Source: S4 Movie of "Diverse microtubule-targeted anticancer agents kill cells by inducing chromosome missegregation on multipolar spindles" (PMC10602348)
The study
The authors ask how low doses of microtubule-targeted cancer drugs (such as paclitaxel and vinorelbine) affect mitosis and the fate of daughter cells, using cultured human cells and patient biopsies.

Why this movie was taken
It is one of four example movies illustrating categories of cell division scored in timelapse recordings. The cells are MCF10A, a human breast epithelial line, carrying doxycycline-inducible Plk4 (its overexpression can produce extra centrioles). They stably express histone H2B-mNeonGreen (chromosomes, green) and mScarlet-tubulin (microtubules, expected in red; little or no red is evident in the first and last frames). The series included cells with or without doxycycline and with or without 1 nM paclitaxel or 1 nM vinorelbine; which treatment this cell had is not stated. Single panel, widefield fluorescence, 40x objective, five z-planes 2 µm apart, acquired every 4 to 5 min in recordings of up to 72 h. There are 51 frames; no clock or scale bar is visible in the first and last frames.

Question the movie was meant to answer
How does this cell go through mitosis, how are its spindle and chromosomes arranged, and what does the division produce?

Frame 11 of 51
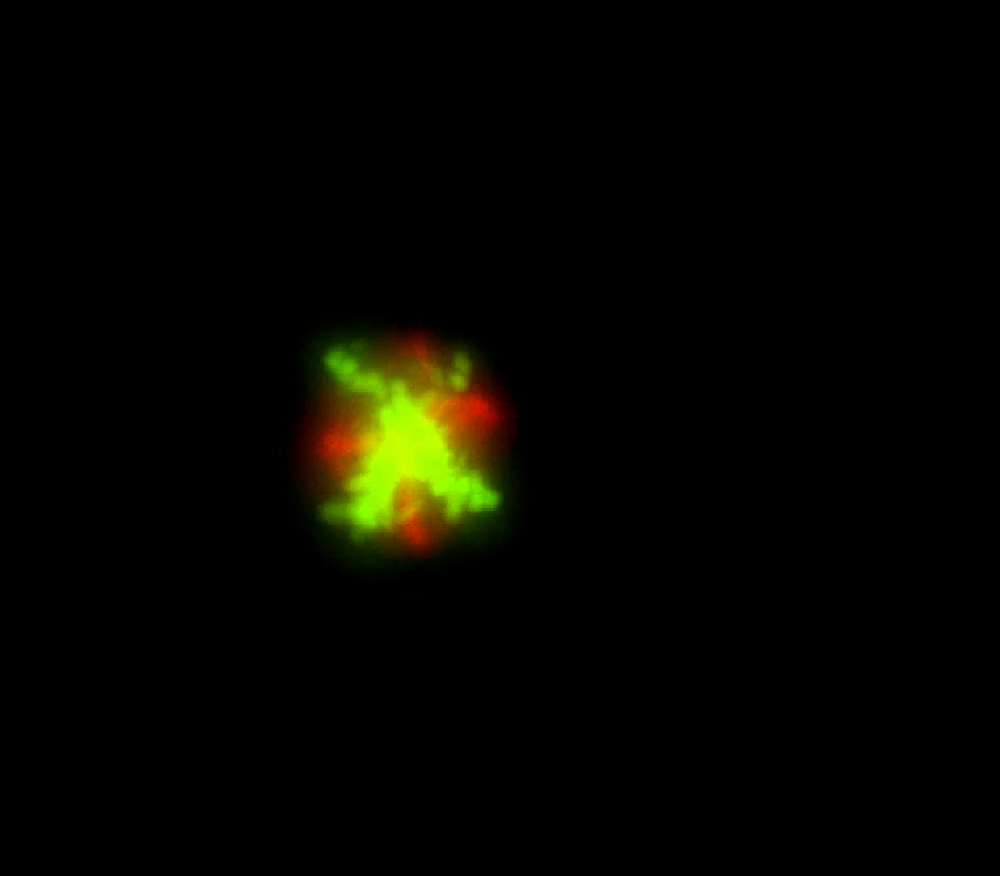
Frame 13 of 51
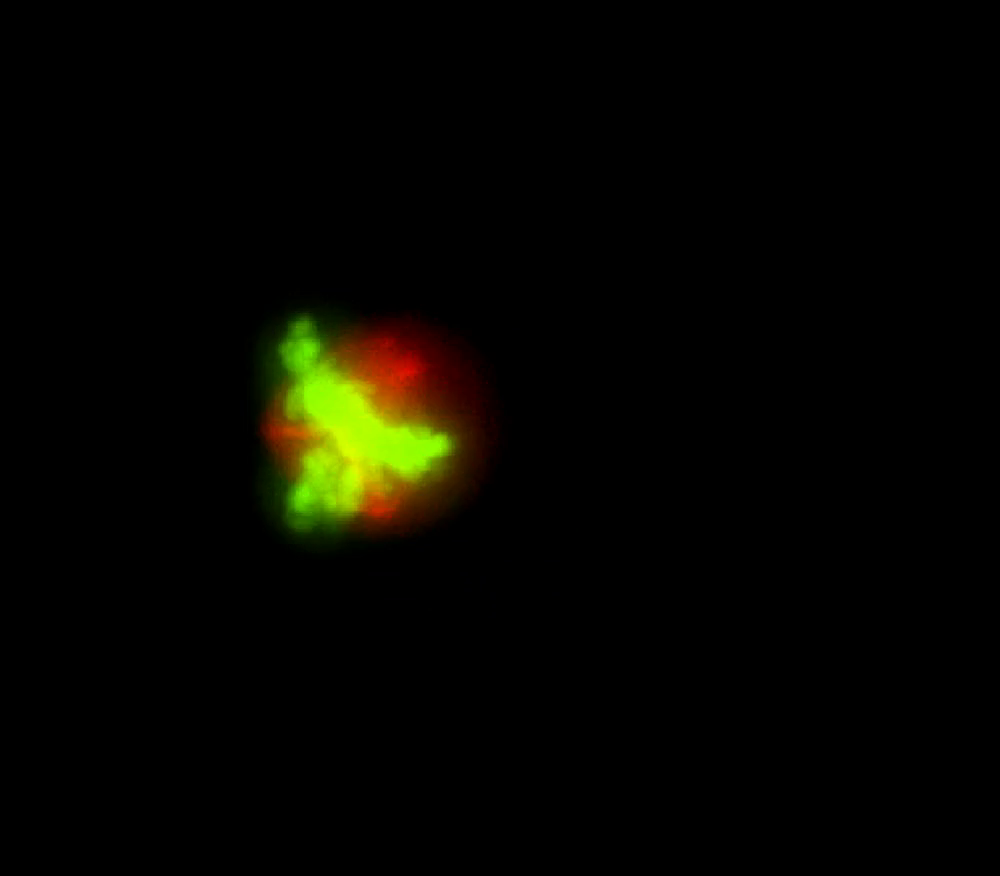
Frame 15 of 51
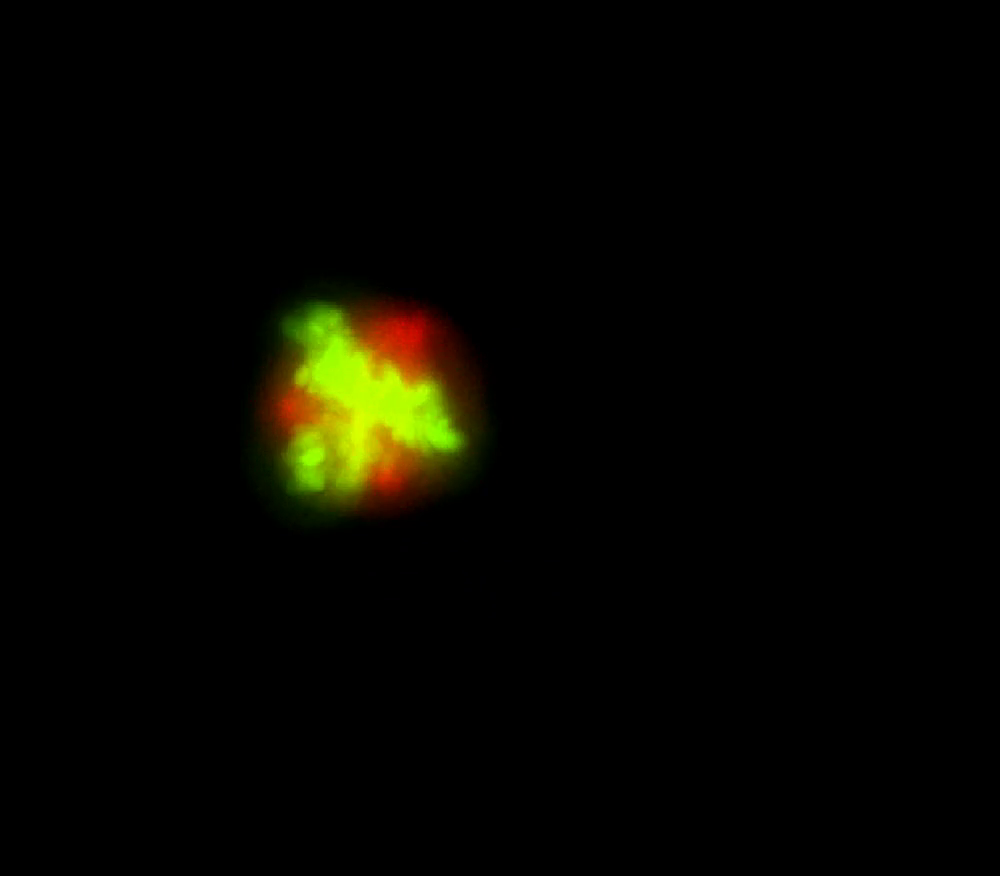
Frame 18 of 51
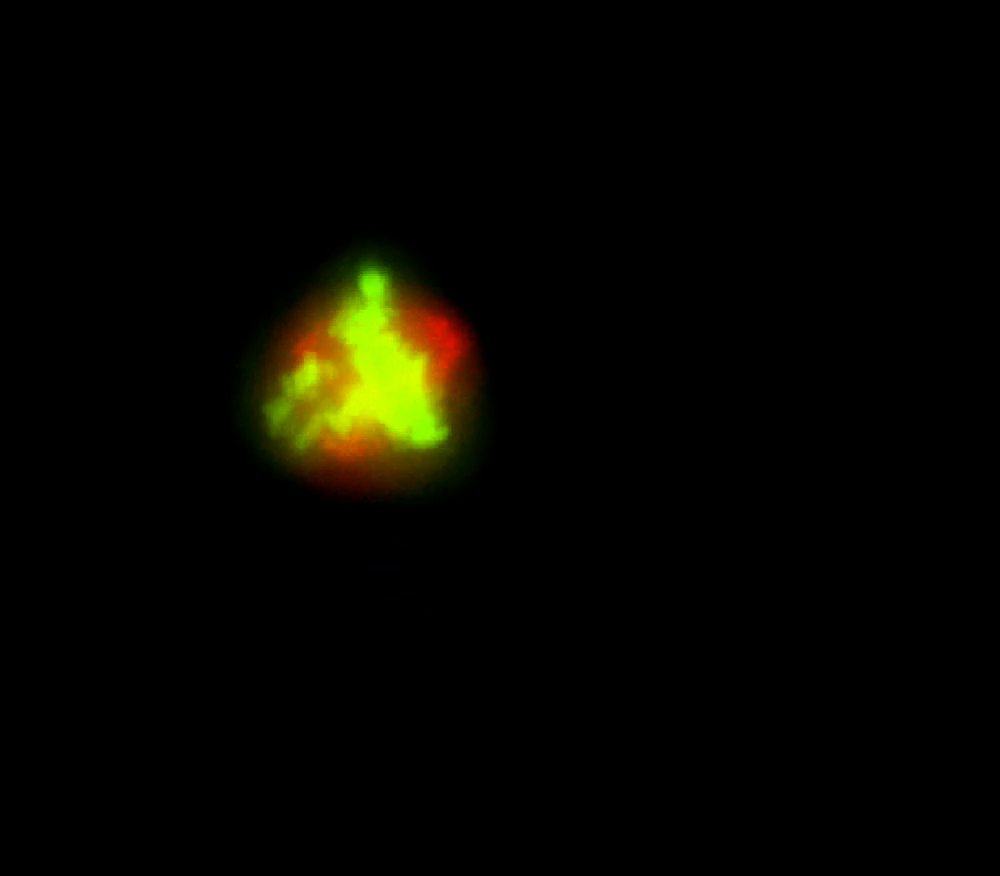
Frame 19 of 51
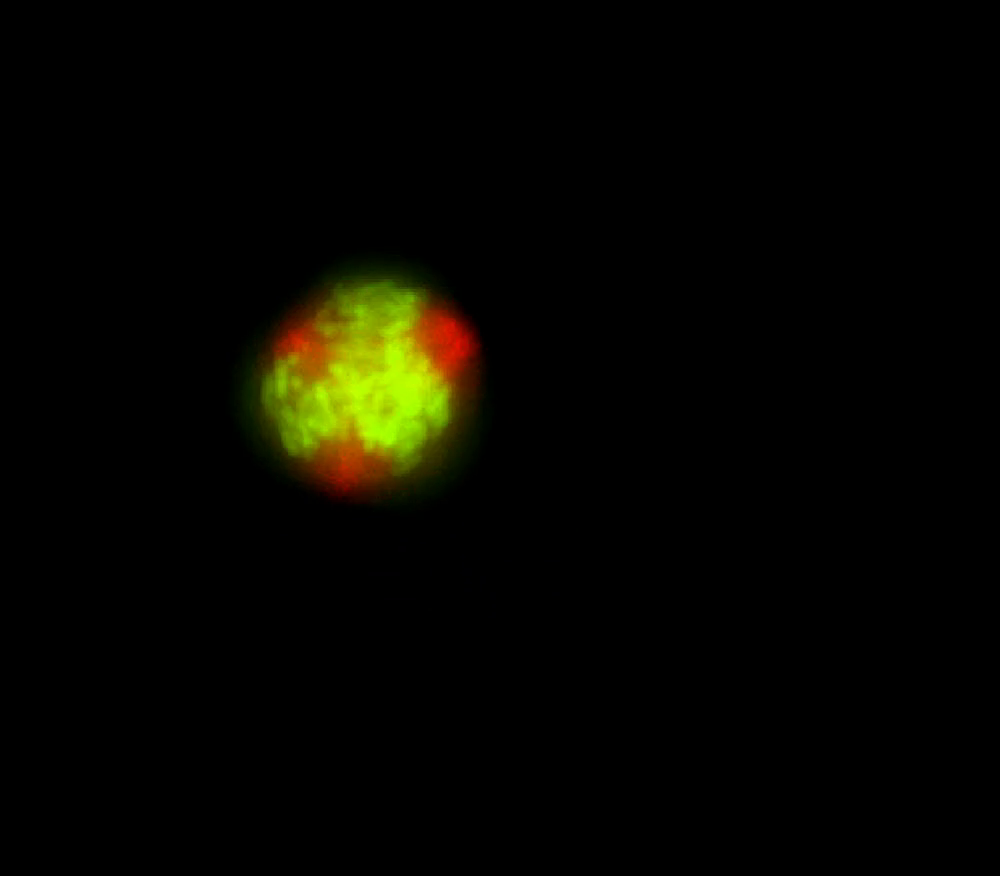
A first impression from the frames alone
The pole formed by convergence probably receives the largest chromosome set, so incomplete clustering could bias inheritance. Seen: two of four poles converge in frames 11-13 into one broad tubulin focus, which faces the thick, bent chromosome bar through frame 18. In frame 20 the compact bar lies at the corresponding pole, and the notes measured about 40:32:28 of H2B at frame 22. Inference: when the poles merge, the chromosome arm between them is lost and the merged pole is flanked by the two densest arms, so it collects more sisters. Reduction from four poles to three could therefore give a predictable largest daughter rather than random three-way segregation. One cell cannot show a rule.

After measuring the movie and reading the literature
Merged spindle pole drew the largest chromosome set
In one dividing human breast cell (1 of 1), two of four spindle poles joined and the daughter at the joined pole showed the largest share of chromosome signal, about 39 percent, but the lead is no bigger than the measuring error seen in one of two control divisions, and whether joining causes it is untested.

One cell, one merger: that is the whole sample, and the tests that a rule needs (many mergers, marked centrosomes, cells tripolar from the start) could not be run on these movies.

A human breast cell with extra spindle poles builds an X-shaped chromosome plate and divides three ways. With green bleed removed from the tubulin channel, four foci are present in frames 9-11. The right and top foci close from 67 to 49 degrees apart, and from frame 13 a single broad focus remains. It can be followed to the compact bar set of frame 20. That set is the largest of three in 31 of 31 frames at the two lowest thresholds, 29 of 31 at the third and 20 of 31 at the highest, where the fading nucleus drops out. Its share is 38-40% after division against about 32 and 29%.

The lead must be set against error. Sisters of the bipolar S1 division stay within 52.4:47.6 early but drift to 57:43. S2 sisters reach 56:44 within a few frames. The lead, a ratio near 1.2, does not exceed that worst case. So the rank is steady, and the size of the excess is not secured.

Geometry is the simplest account. Sisters on one plate arm go to the two poles beside it. The arm between the converging poles shrank from 19 to 10% of H2B; afterwards the merged pole was flanked by the two larger arms. Half of each predicts 35-37%, against 38.5-39 measured. In S3 the same calculation gets the order right but overpredicts the small set by 8-19 points, so arm sharing works only roughly. No chromosome was followed, and cause is open: that arm was the smallest before the poles met, and the right pole was the brightest in three of the four preceding frames. One pole of three must be largest, so agreement in one cell has a one-in-three prior.

The source paper shows this division class (Fig 2D), DNA per daughter (Fig 4B; Fig F) and unevenness of tripolar sets (Fig 5D-E), but nothing opened sorts sets by pole merging. By Fig 4D even the largest daughter here, at about 77% of a normal content, belongs to the class that mostly dies. The nearest paper opened, PMC7250578, shows uneven centrosome clustering and uneven DNA in multipolar divisions; PMC2719800 shows errors after pole coalescence. What is left as new is a narrow link, seen once and nearly implied by geometry.

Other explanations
1. Coincidence, unequal three-way division unrelated to merging (about 20%): one of three sets must be largest, so a match has a one-in-three prior. Uneven tripolar sets are common (Fig 5D; PMC7250578). Against: the largest set agrees with the arms before anaphase.
2. Measuring error makes the lead (about 15%). For: S2 sisters read 56:44; late S1 57:43. Against: same rank in f21-39 at all four thresholds; clipping lowers the bar's share.
3. Misassigned pole in z (about 5%). Against: continuous positions f13-20. z is not recoverable.
Compatible with the geometry but a different cause (not separable here): reverse order, the poles met because few chromosomes lay between them, since that arm was already smallest at f8-9 (19% against 22-34%); or a pre-existing strong pole, since the right pole was the brightest in tubulin at f8, f9 and f11, though not f10.

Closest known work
PMC7250578 (opened, passages; nearest): Same: extra centrosomes cluster unevenly, and DNA is measured as uneven among three or four anaphase poles in tetraploid cells. Differs: in the passages read, DNA share is not tied to a pole formed by merging.
PMC2719800 (opened, passages): Same: spindle pole coalescence after multipolar prometaphase causes missegregation. Differs: bipolarised cells and lagging chromosomes, not set size.
PMC10602348 (source, opened): Same cells and H2B method, set symmetry plotted. Differs: not sorted by merging.
PMC4579388 (search result only): centrosome age biases missegregation in bipolar cells.
Left as new: only the link between a merged pole and the largest of three sets, in one cell.

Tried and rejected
Pole misassignment in projection: rejected by tracking. Threshold as cause of the largest set: rejected for f21-39; from f40 the fading large nucleus falls below threshold 40 and the measure fails. Bipolar controls as proof of accuracy: came out against me. S3 as a second merger: rejected, poles too blurred, used only to check arm sharing. S2 neighbour: cut by the edge. Survival advantage of the larger daughter: rejected as a claim.

